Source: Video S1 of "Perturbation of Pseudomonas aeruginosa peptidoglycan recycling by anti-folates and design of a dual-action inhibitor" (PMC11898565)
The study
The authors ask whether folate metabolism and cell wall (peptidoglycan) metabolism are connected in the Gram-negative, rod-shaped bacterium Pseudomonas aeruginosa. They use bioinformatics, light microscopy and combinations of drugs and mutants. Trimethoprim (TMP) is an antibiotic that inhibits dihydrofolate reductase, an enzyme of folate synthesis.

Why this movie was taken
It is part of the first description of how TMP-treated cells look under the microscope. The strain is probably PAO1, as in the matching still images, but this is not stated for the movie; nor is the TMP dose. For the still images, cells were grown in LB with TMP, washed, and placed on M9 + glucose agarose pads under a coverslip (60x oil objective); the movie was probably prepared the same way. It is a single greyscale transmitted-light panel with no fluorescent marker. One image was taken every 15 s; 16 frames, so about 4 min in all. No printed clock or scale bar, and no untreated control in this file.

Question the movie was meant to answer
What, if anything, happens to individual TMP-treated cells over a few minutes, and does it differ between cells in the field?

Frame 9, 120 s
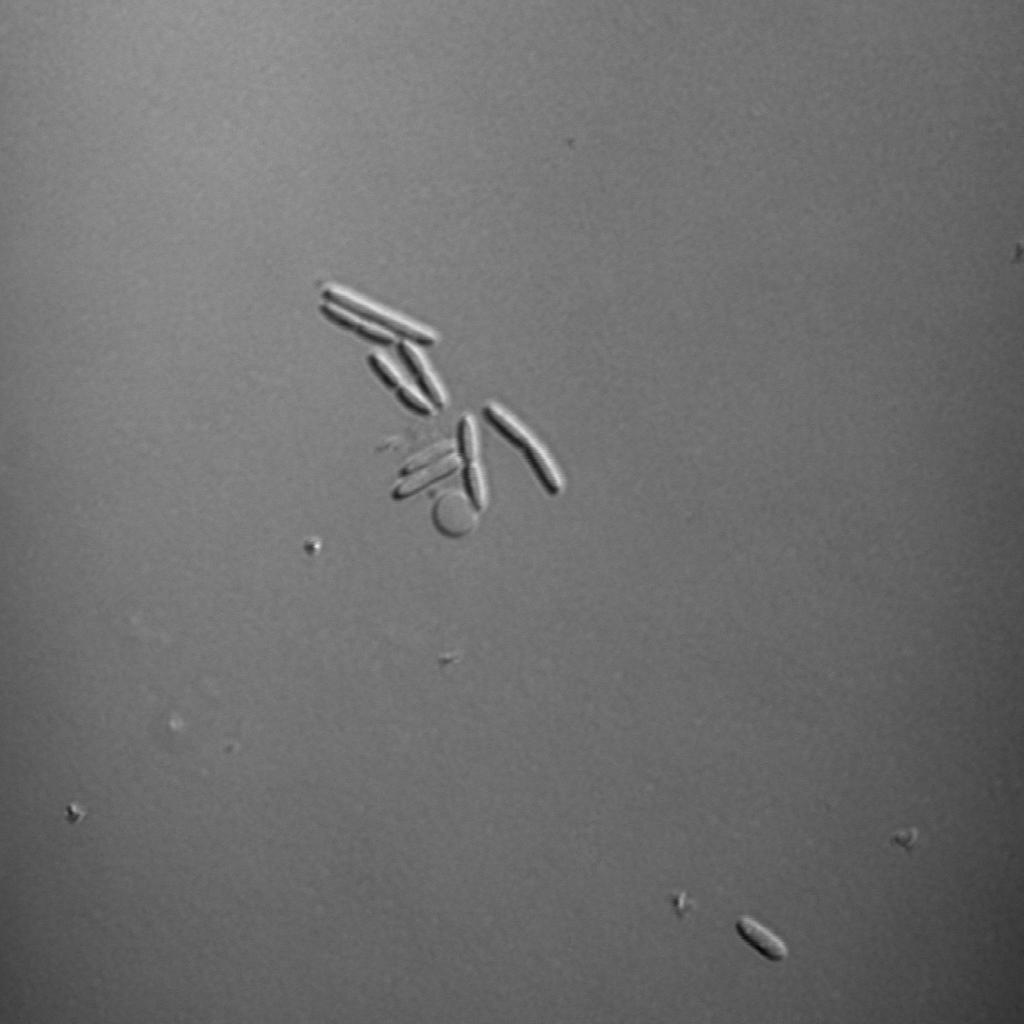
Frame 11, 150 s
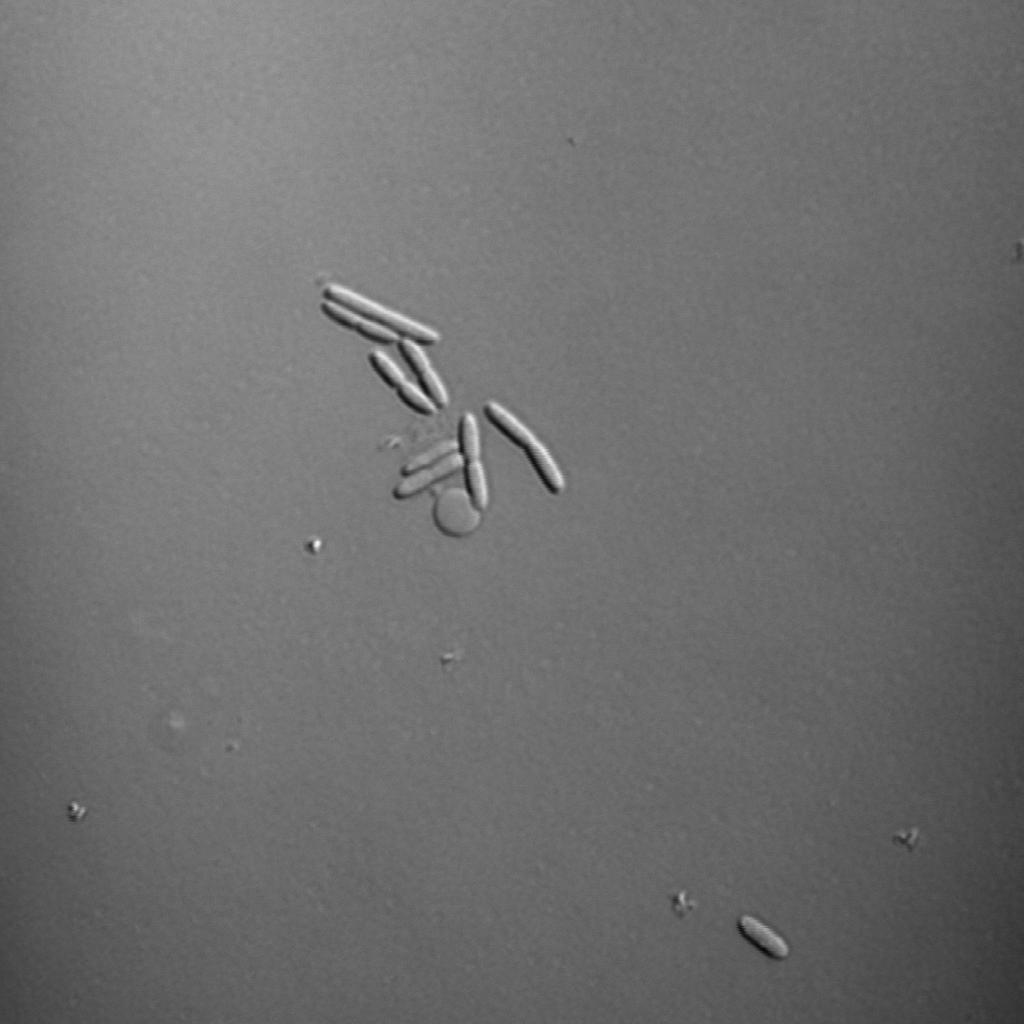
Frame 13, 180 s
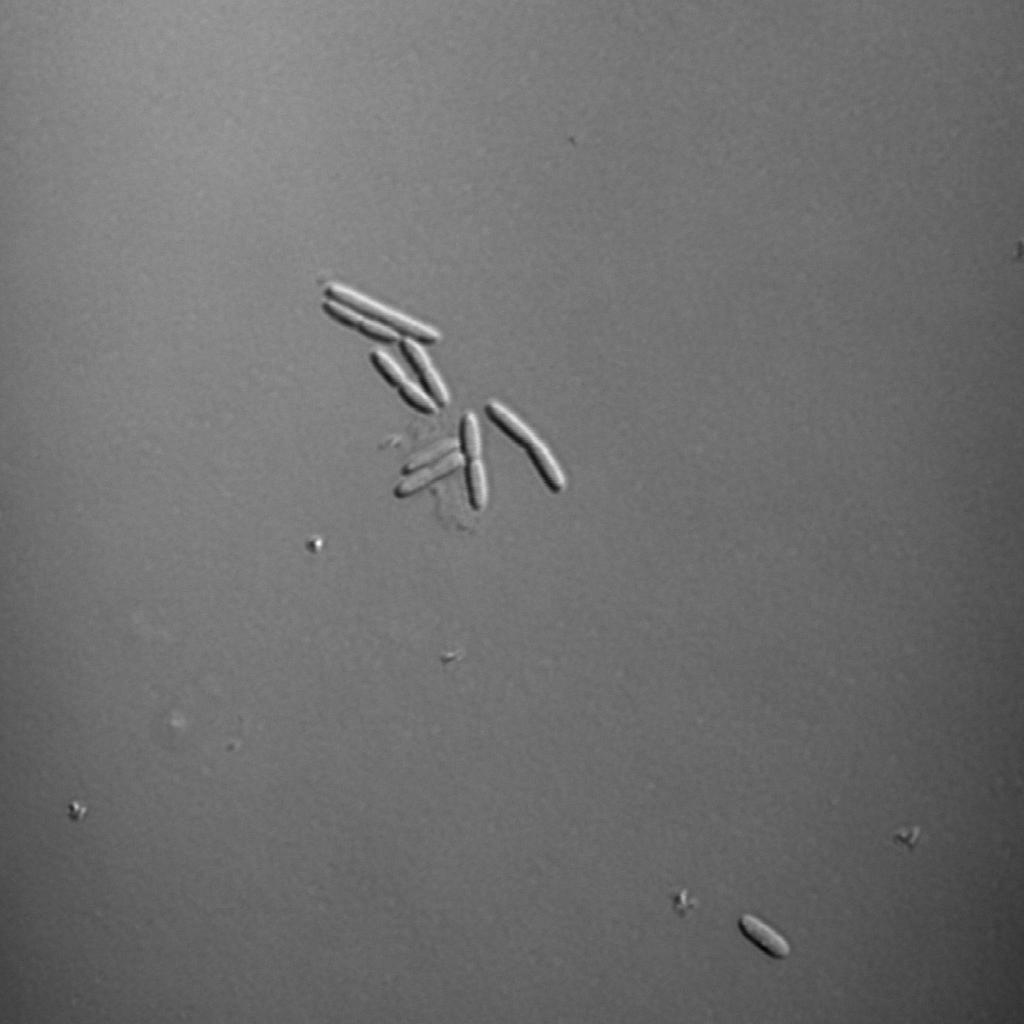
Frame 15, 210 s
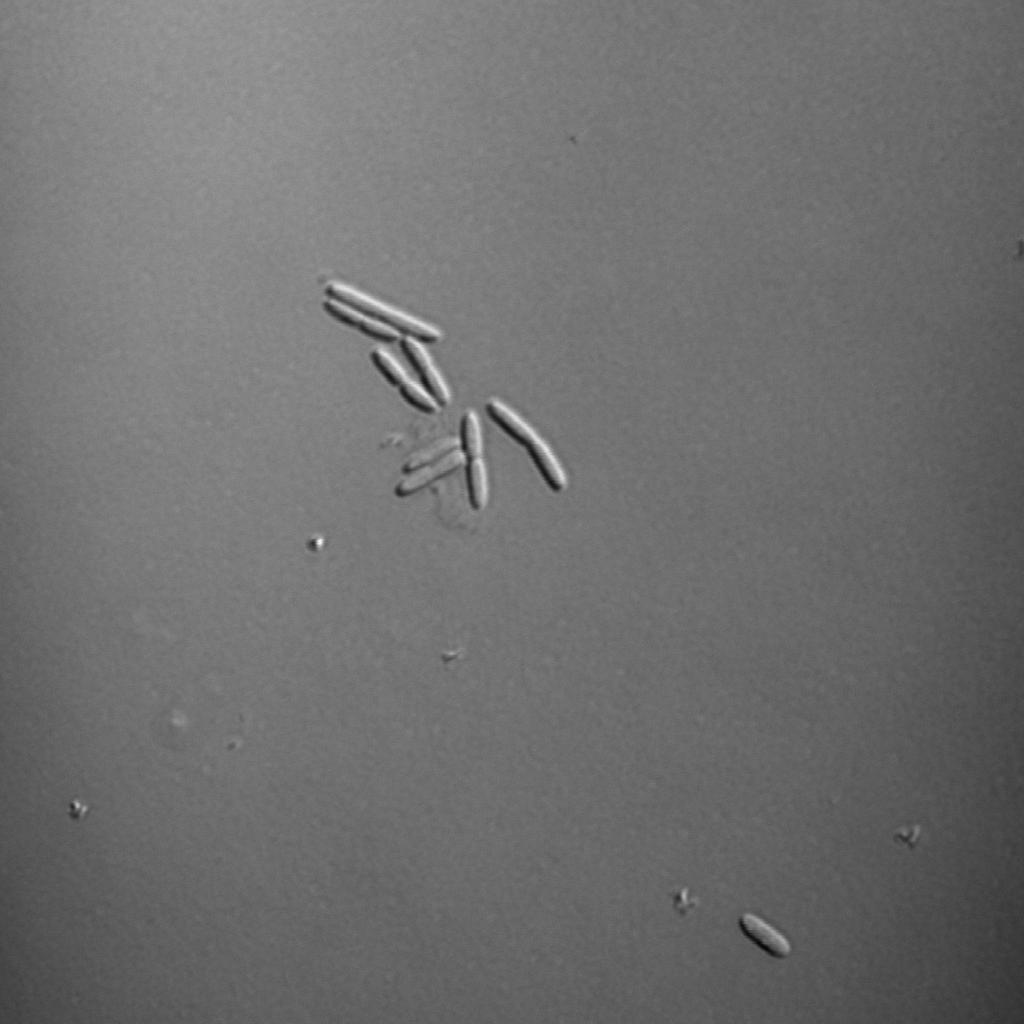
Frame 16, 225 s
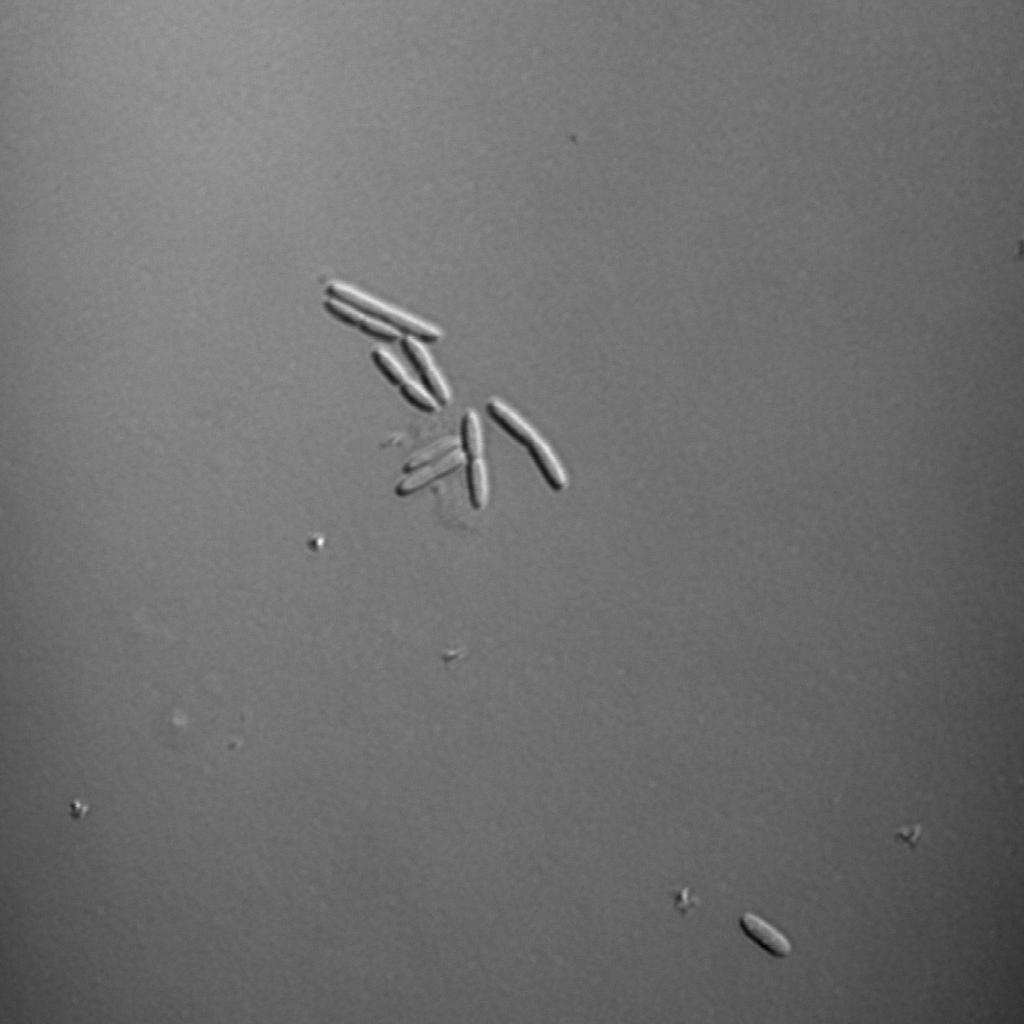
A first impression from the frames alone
A round, apparently wall-deficient cell bursts within one 15 s interval, with no progressive swelling beforehand. Frames: the spheroid keeps its smooth edge and diameter, apart from focus changes, through 165 s; at 180 s only a ragged film remains. Established: a membrane with little wall support ruptures after only a small area strain. Inference: the cell was sitting near its tension limit and a small trigger or a local defect tore it, rather than steady water uptake. This is a cell-wall-type death in cells treated with a folate inhibitor, which is classically expected to stall DNA synthesis and cause filamentation. It is one event with no control, so a role for TMP is suggested only.

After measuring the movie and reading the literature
A round, drug-treated bacterium bursts within 15 seconds
In one film of bacteria treated with trimethoprim, the single clear round cell keeps nearly the same size for almost three minutes and then bursts between two pictures 15 seconds apart, which is the event the authors made the movie to show.

What cannot be tested comes first: this is 1 bursting cell of 1 clear round cell, with about 9 rods that do not burst, in one field and without a control. The cause of the weak wall is not visible.

A cell with little wall support holds a round shape only while its membrane bears the internal pressure. The movie shows such a cell failing. It is smooth through frame 12 (165 s); at 180 s only a ragged film lies in its place. Footprint texture drops from 18.4 to 7.5 while distant rods barely change, and brightness and drift are continuous. The observation is confirmed; wall deficiency is inferred.

'No progressive swelling' holds with limits. Apparent radius follows focus by up to 4 px. From a fixed centre the rim lies at 25.65-25.8 px early and 25.85-25.95 px in the last three frames, and 1% test enlargements are detected. Change in the last 30 s is below about 0.5%. Over the whole record the sign is unsettled: the dark rim suggests a rise near 1%, the noisier edge estimates a fall. Since a membrane yields near 10% strain and the final 15 s are unseen, a local tear and slow water uptake cannot be separated. Line tearing in frames 10 and 12 leaves a mechanical trigger possible.

The sphere is not visibly a bulge of the constricted rod, which remains afterwards, although its contrast falls 9%, more than its neighbours'. Its lower half turns by about 4 degrees toward the empty space, 3 degrees in rows above the sphere; three control rods change by 0.3-1.3 degrees and a fourth was unusable. The sphere was perhaps pressing on it (inference, one rod).

The paper reports the burst in its abstract, Results and video legend. It also counts round cells: none untreated, rising to 6.56% with dose. TMP's link to rounding is therefore stronger than the reader allowed; its link to bursting has no control.

The death is familiar in this species. Rods round up and explode through the pyocin endolysin under RecA control; levofloxacin does this too, through RecA; Alp is another DNA-damage lysis route. TMP induces SOS in E. coli. So the reader's contrast between wall death and stalled DNA synthesis may be false here, because DNA stress can itself lead to wall loss. Searches of the paper found no discussion of this. Against it, this sphere lasted at least 165 s, when 86% of biofilm round cells lasted under 60 s. The deciding test is to count round and bursting cells in recA and lys mutants under TMP, with thymidine rescue and fast imaging.

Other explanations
1. SOS-induced programmed lysis. For: P. aeruginosa rounding then explosion needs the endolysin Lys and RecA and is induced by ciprofloxacin and mitomycin C (PMC4834629); levofloxacin spheroplasts lyse explosively, but not in recA mutants (PMC10896071); Alp lysis is triggered by DNA damage (PMC7969949); TMP killing in E. coli is associated with SOS (PMC3258297). Against: this cell lived at least 165 s, while 86% of 150 PAK biofilm round cells lived under 60 s; no TMP test found. About 40% as upstream cause.
2. Direct folate-peptidoglycan defect. For: TMP changes PG-recycling intermediates and synergises with fosfomycin and cefoxitin. Against: population measurements, not of round cells. About 40%.
3. Preparation or imaging trigger (PBS wash, pad, coverslip, light, disturbance seen as line tearing in f10 and f12). Fluorescence illumination raises burst frequency in Turnbull. Could set the timing; does not explain dose-dependent rounding. Against: f10 had the larger jitter and no burst followed for at least 30 s. About 25% as contributor.
4. Steady water uptake to a yield point: not excluded; sign of slow change unsettled. About 30%.
5. Drift or defocus of an intact cell: under 3%.
6. Bulge of the adjacent rod: about 8%; the rod remains, though its contrast falls 9%.

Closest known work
Nearest: PMC11898565 (source, opened): the same event, called explosive lysis. Left as new: only the numbers (near-constant size to within about 1%, timing under 15 s) and the small turn of one neighbour.
PMC4834629 (opened): P. aeruginosa rods turn round and explode, some round cells long-lived; Lys- and RecA-dependent; ciprofloxacin and mitomycin C induce it. Same species and morphology; differs in trigger and usual round-cell life.
PMC10896071 (opened): levofloxacin-treated PAO1/PA14 form spheroplasts and lyse explosively, RecA-dependent. Different drug, stationary phase.
PMC8372035 (opened): E. coli beta-lactam bulges swell over minutes (life ~3 min) and lyse explosively. Differs in swelling, species and drug.
PMC7969949 (opened): Alp lysis in P. aeruginosa after DNA damage; no trimethoprim passage returned.
PMC3258297 (opened): SOS associated with TMP killing in E. coli; no bursting described in the passages read.

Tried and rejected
Free circle fit: focus shifts it by up to 4 px. Outer- and inner-edge radii: noisier, and mostly point to shrinkage in f11-12, against the small rise of the dark rim. DIC phase comparison of sphere and rods for dilute contents: lines crossed neighbours or the border, not used. Movement of distant rods at the burst: none above about 0.15 px for the right rod and the pair. Pale-rod shifts follow focus. Right-rod upper-half angle as control: unstable. A second burst or round cell in the stretched field: none found; one faint unchanged disc with a speck, unidentified. Literature: title and abstract searches on TMP, rounding, SOS and pyocins gave no earlier antifolate bursting in P. aeruginosa; this is not an exhaustive search.

